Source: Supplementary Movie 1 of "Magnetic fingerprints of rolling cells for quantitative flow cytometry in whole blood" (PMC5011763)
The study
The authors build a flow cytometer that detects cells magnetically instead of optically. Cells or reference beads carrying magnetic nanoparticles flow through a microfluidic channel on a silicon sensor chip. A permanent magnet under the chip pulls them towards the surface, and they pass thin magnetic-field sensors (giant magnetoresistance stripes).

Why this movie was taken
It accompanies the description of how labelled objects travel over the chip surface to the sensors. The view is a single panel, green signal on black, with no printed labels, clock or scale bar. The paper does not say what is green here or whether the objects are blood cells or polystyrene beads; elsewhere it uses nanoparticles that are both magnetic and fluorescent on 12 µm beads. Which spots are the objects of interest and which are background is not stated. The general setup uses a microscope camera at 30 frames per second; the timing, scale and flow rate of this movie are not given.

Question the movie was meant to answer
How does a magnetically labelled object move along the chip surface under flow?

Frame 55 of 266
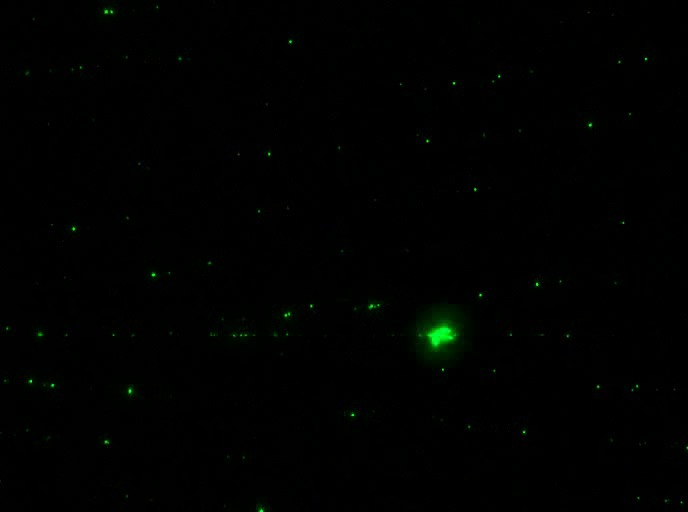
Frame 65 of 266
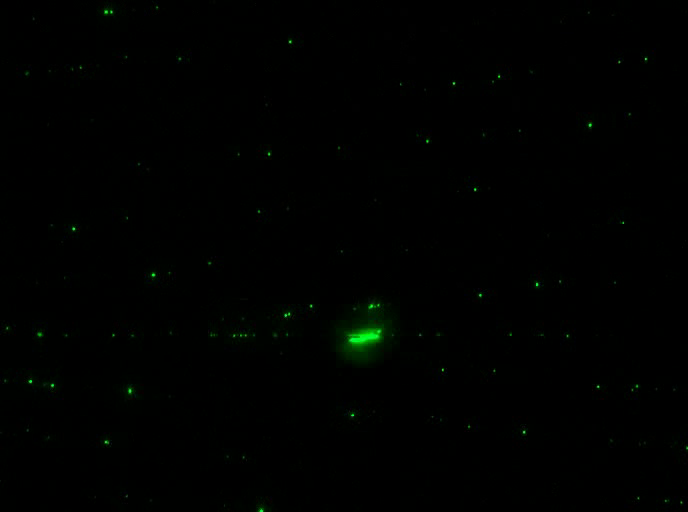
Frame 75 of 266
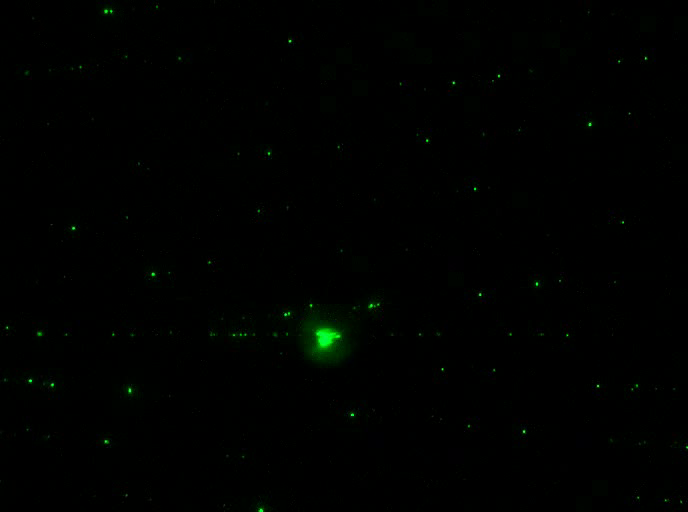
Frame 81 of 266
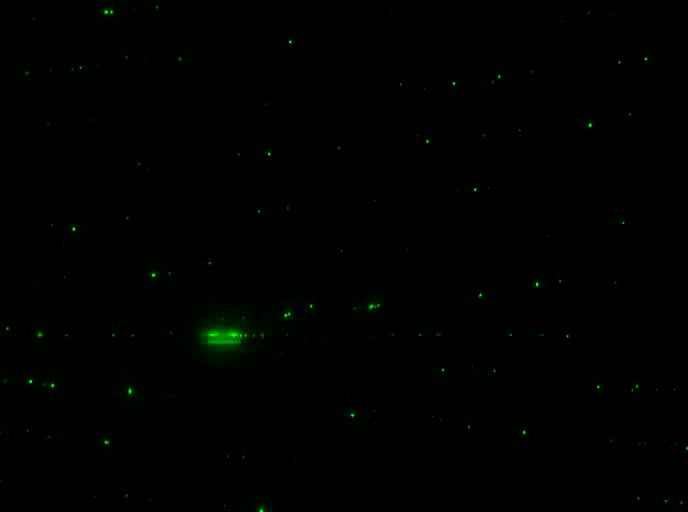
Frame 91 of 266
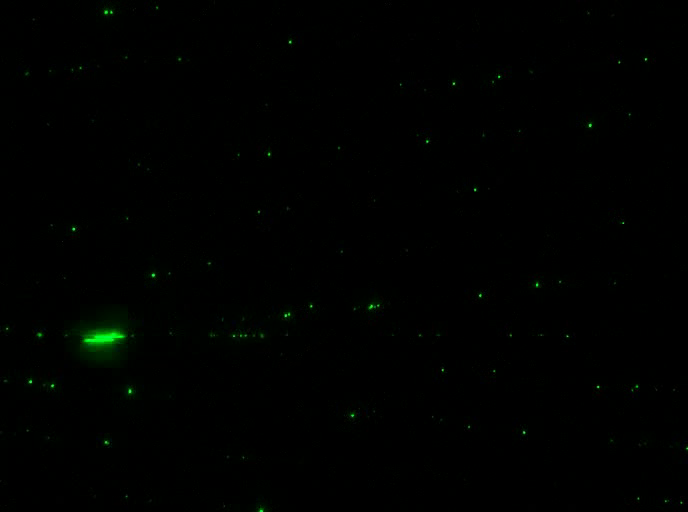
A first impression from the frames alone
Two objects matched in speed upstream respond by different amounts at the same place. Seen: before the dense stretch both objects make nearly the same average advance per view. Beyond it the first quickens by about half and the second by about a quarter, and both keep the higher pace. Inference: the shared location points to the track or local flow, while the unequal size of the step points to a property of each body, such as magnetic load, size, height or grip. A flow change alone should speed similar bodies by similar fractions. If magnetic hold relaxes there, the step could report how strongly a body is labelled, which would matter for reading signal length as cell size or speed. Only two objects support this.

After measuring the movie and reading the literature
Two beads speed up unequally at one spot
Two labelled bodies moving at almost the same speed along a chip both speed up at the same place, seemingly by different amounts, but with two bodies and uncertain frame timing the difference is not secure, and six of seven speed-matched bodies in a companion movie responded alike at another speed-up point.

First, what counts against the claim. The decisive tests (many bodies at this site, unlabelled beads, magnet withdrawn, timestamps) cannot be run on these files. The nearest test available came out against it: in Movie 2, six of seven bodies matched in rail speed respond alike at the rail tip (ratios 1.19-1.21) and one differs (1.29). A simulation with equal true responses and Movie 3-like timing jitter gives Movie 1's difference with p=0.12.

What is seen. Labelled bodies roll along the chip under drag from the flow and hold from magnetised stripes. In Movie 1, two of two bodies travel at nearly equal speed, 38.7 and 37.1 px per view, then both speed up at the same place, to 59.3 and 46.6. Only one file frame in five is a new view. The ratios are about 1.5 and 1.26. Permuting the steps supports a difference (p=0.008, or 0.029 without the spanning step), but the gap narrows to 1.44 against 1.28 over the last two steps. A slows from 65 to 52.5, so it does not simply keep its new pace. Blur lengthens in both, by similar amounts: real acceleration, but no support for inequality.

Where it happens is inferred. Stationary spots outline evenly spaced oblique lines matching the slope of Movie 2's chevrons. The dense stretch lies about where the innermost chevron would close on the rail, and probably is not the tip, since the pattern continues downstream. Yet Movie 2 shows no step where its innermost chevrons end beside the rail, so the junction itself is not shown to cause a step.

Movie 2 does show a speed step at a guide feature: 13 of 13 measured bodies are faster beyond the tip, while neighbours still on the rail in the same views are not. That supports the first reader's inference that the track matters. It does not establish that a property of each body sets the size of the step.

Cause of the difference: untested. A is brighter and its centre is slightly off B's line, but widths are close. Label load, seat, debris contact, height and timing all remain. Movie 2 darkness does not predict the ratio. Movie 3 gave no traceable bodies.

The source paper gives the drag-hold balance and sensor speeds by cell type. PMC11051966, the nearest paper opened, links faster cells to rail-tip bumping and aggregates. What remains new is a position-resolved step in two bodies, with a tentative difference in size: modest, and best treated as a lead.

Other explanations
1. Timing irregularity exaggerates the difference (about 30%): for, the jitter null is p=0.12, A's 29.8/53.5 pair, equal growth in blur; against, permutation p=0.008-0.029. It does not explain a step at one place in both bodies. 2. Different seat on the rail or chance contact with debris (about 25%): for, A's intensity centre lies 3-4 px off B's line and bright spots shift downstream between passes (x about 39 to 22, 275 to 262); not testable with one pass each. 3. Label load or magnetic moment (about 20%): for, A is brighter; against, as above. 4. Size, height or clustering (about 20%): for, a larger body sits in faster flow and A is slightly larger in some widths; against, vertical 25% widths of 28.1 and 26.1 px upstream, 25.9 and 25.8 downstream, too close for a 1.27-fold speed ratio; lift height unmeasured. 5. Local flow change alone (about 5%): would be expected to scale similar bodies alike; cannot be excluded if the unequal size is timing. Shares refer to the difference between A and B, not to the shared step.

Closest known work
PMC11051966 (opened; same type of device): the nearest; says bumping at the tip of the magnetic rail may accelerate cells and that aggregates on rails protrude into faster flow and cross sensors faster; reports speed spread at the sensor (CV 0.34). Same: body-dependent speed linked to the rail. Different: no tracking along the rail or before/after comparison. PMC5011763 (source, opened): drag against magnetic hold and size-dependent sensor speed; no position-resolved speed. PMC12844116 (not opened, abstract snippet only): lateral speed near soft magnetic strips depends on bead load. Left as new: only the position-resolved speed step, and a tentative size difference in two bodies.

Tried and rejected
Dense stretch as rail tip: disfavoured. Vertical size as the full cause: too small. Clock artefact as cause of the shared step: disfavoured; of the unequal size: not excluded. Darkness as predictor in Movie 2: none. Slower rail speed giving larger ratio (rho -0.77): not used, the ratio shares its denominator with rail speed. Differences between Movie 2 bodies after the tip: marginal, p=0.056. First centroid track was pulled by static spots and replaced. Movie 3 tracking failed. Not possible here: unlabelled beads, withdrawn magnet, other flow rates, camera timestamps, many bodies at this site. Searches showed no position-resolved rail speed in their listings.

